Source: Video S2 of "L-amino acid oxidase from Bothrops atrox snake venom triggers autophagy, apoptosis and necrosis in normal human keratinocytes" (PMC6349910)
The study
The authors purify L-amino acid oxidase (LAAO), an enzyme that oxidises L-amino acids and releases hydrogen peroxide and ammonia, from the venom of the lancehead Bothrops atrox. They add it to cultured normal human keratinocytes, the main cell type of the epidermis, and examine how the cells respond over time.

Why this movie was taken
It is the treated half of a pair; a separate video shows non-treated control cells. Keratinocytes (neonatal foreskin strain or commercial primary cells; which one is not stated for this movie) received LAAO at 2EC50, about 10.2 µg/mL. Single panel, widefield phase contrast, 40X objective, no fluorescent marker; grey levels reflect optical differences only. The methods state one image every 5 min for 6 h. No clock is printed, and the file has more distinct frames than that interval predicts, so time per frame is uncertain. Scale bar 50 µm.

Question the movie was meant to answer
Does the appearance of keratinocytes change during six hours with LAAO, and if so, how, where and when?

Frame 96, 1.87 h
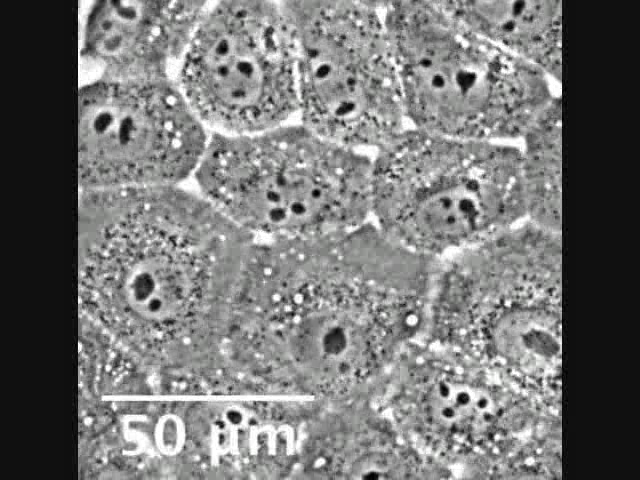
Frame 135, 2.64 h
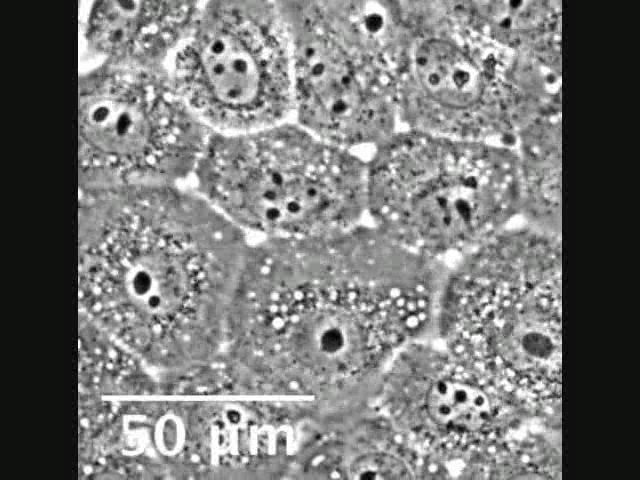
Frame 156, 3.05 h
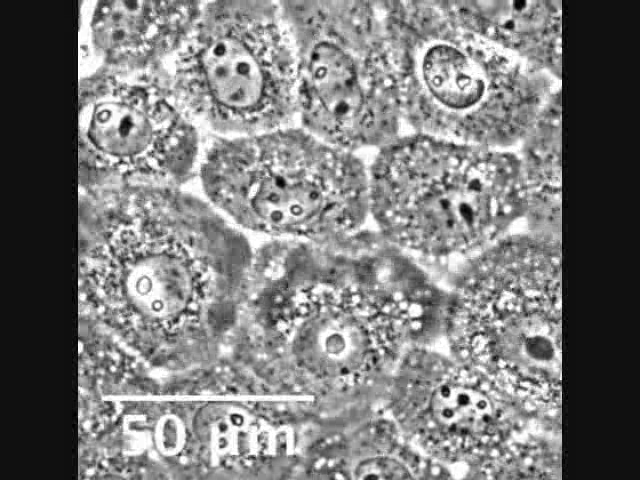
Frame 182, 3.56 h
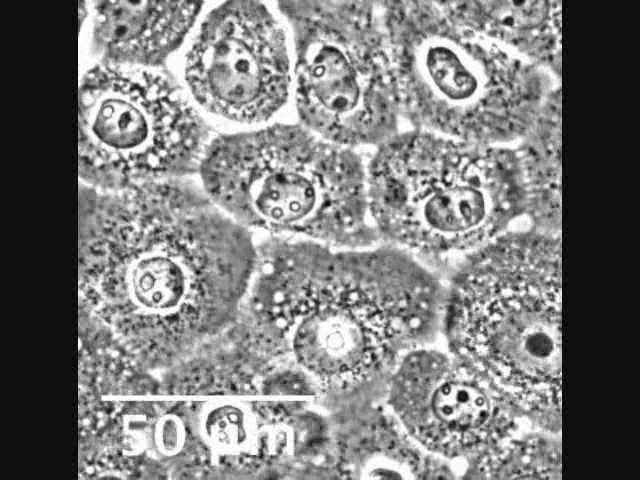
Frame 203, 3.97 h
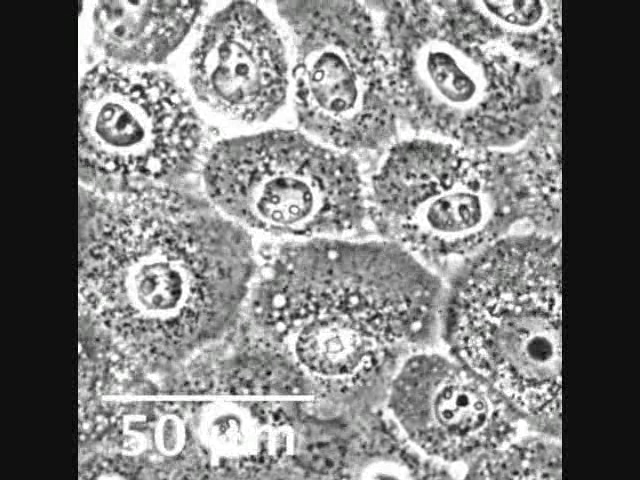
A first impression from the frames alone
Nucleoli inside one nucleus become ring-like at different times. Seen: in the left-edge cell one nucleolus pales at 2.64 h and is a ring by 2.73 h, while its close partner stays solid past 3.4 h. The central nucleus holds rings and solid bodies together from about 2.91 h. In the lower left nucleus the small nucleolus changes before the large one. Known: nucleoli in one nucleus share the same nucleoplasm, and nucleolar stress can segregate or disperse their components. Inference: the switch depends on the individual nucleolus, perhaps its rDNA activity, size or height, and not only on a nucleus-wide signal or whole-field focus. A hollow look could also be phase inversion.

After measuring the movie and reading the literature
Nucleoli in one dying nucleus change separately
In one movie of skin cells treated with a venom enzyme, nucleoli inside the same nucleus turned from solid dark bodies into rings at clearly different times in 5 of the 8 nuclei that could be compared, but the ring look depends partly on focus and may be an optical contrast flip, not a hollow nucleolus.

No focus stack, phase measurement or protein marker exists for this movie, and one test went partly against a structural reading: late in the film, 5 of 20 ring-like nucleoli, in 4 nuclei, lost most of their ring contrast in softer images and regained it in the final one. The ring is therefore partly a matter of focus.

What is seen is still striking. Between about 2.6 and 4.6 h, nucleoli of keratinocytes given the venom oxidase go from solid dark bodies to thin dark rings, and siblings in one nucleus do so at different times. In the left-edge cell one nucleolus is a ring while its neighbour is solid; the central nucleus holds ring, paling and solid bodies together. Across 28 nucleoli in 10 nuclei, 23 to 26 changed, depending on threshold. Siblings differed by at least 20 min in 5 of 8 comparable nuclei at all three thresholds; in N2, N4 and N7 the gap was small or tracking-limited. The small-before-large order in the lower-left cell is real by eye but only 1-2 exposures long. The untreated movie shows solid nucleoli throughout by eye.

Focus does not easily explain the onset: 18 of 25 changes came after the mild sharpening at u32-36, neighbours in one image differ, and early soft images contain no rings.

The likeliest cause, inferred, is contrast reversal. Phase contrast turns from dark to bright once a body delays light enough. In favour, 24 of 28 nucleoli darkened first, the four large ones profiled paled broadly without an enlarging hole, and simulated rising optical path gives the same sequence. Rings accompany nuclear shrinkage and rim darkening. Against, 4 of 28 did not darken first, only 3 of 28 became dark again, and a void also makes a ring in the simulation. Real core loss keeps about one chance in four.

So the switch is individual in appearance; whether the biology is individual is untested. Size and darkness did not predict order, and height or local surroundings could stagger an optical threshold under a nucleus-wide change. rDNA activity was not testable.

The paper describes vesicles, detachment and pyknosis only; Fig 4 skips from 2 to 4 h, and Fig 3 does not resolve nucleoli. Stress-related nucleolar densification is known in HeLa cells (PMC6679011), and stress has been scored per nucleolus. What remains new is the staggered timing between siblings in this setting. Quantitative phase stacks with an NPM1 or fibrillarin reporter would decide.

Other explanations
1. Real core loss or reorganisation, nucleolus by nucleolus (about 25%). FOR: a void also gives a ring in simulation; 25 of 28 show no late return to dark; H2O2 oxidises nucleoli and displaces NPM1 (PMC5133708). AGAINST: 24 of 28 darken first; broad paling in the 4 profiled. May act together with condensation. 2. Focus or height as the main cause (about 13%). FOR: 5 of 20 rings are lost and regained with focus, which partly meets the first reader's refutation test; mild sharpening at u32-36 coincides with 7 of 25 switches. AGAINST: 18 of 25 switches come later, with field sharpness roughly steady; 15 of 20 did not lose over 60% of contrast; the early soft images show no rings; neighbours differ in the same image. 3. Compression or repeated frames (under 2%): sets timing granularity only. 4. rDNA activity as the switch: no evidence here for or against.

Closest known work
Nearest opened: PMC6679011 (passages), label-free tomography of live HeLa nucleoli: refractive index rises and nucleoli compact under ATP depletion and actinomycin D over 20-80 min. Same: optical change of stressed nucleoli. Left as new: sibling nucleoli changing at different times during LAAO-induced death. PMC13743745 (passages): stress reorganisation scored per nucleolus and correlated with its nascent rRNA; sub-micron rings, not whole-nucleolus change. PMC5133708 (passages): H2O2 oxidises nucleoli and moves NPM1; differences reported between cells. PMC8107432 (passages): non-lethal H2O2 alters nucleolar redox and pre-rRNA. PMC11169520 (passages): holographic nucleolar optical thickness; notes that ordinary phase contrast is not quantitative. Not opened, abstract only: PMC6803363, local irradiation affects rRNA synthesis locally without overall effect on other nucleoli; PMC10956046, ring-like NPM1 after ZNF692 knockdown.

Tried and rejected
Area or darkness as predictor of order: none found. Automatic ring counter: too noisy. First simulation: wrong contrast sign, rerun. Centre-minus-rim timing: failed on irregular shapes and drift, replaced by interior rise at three thresholds. N10e dropped for poor segmentation. My earlier wording that nearly all darken and that focus reversal concerned one nucleus was corrected to 24 of 28 and to 5 nucleoli in 4 nuclei.

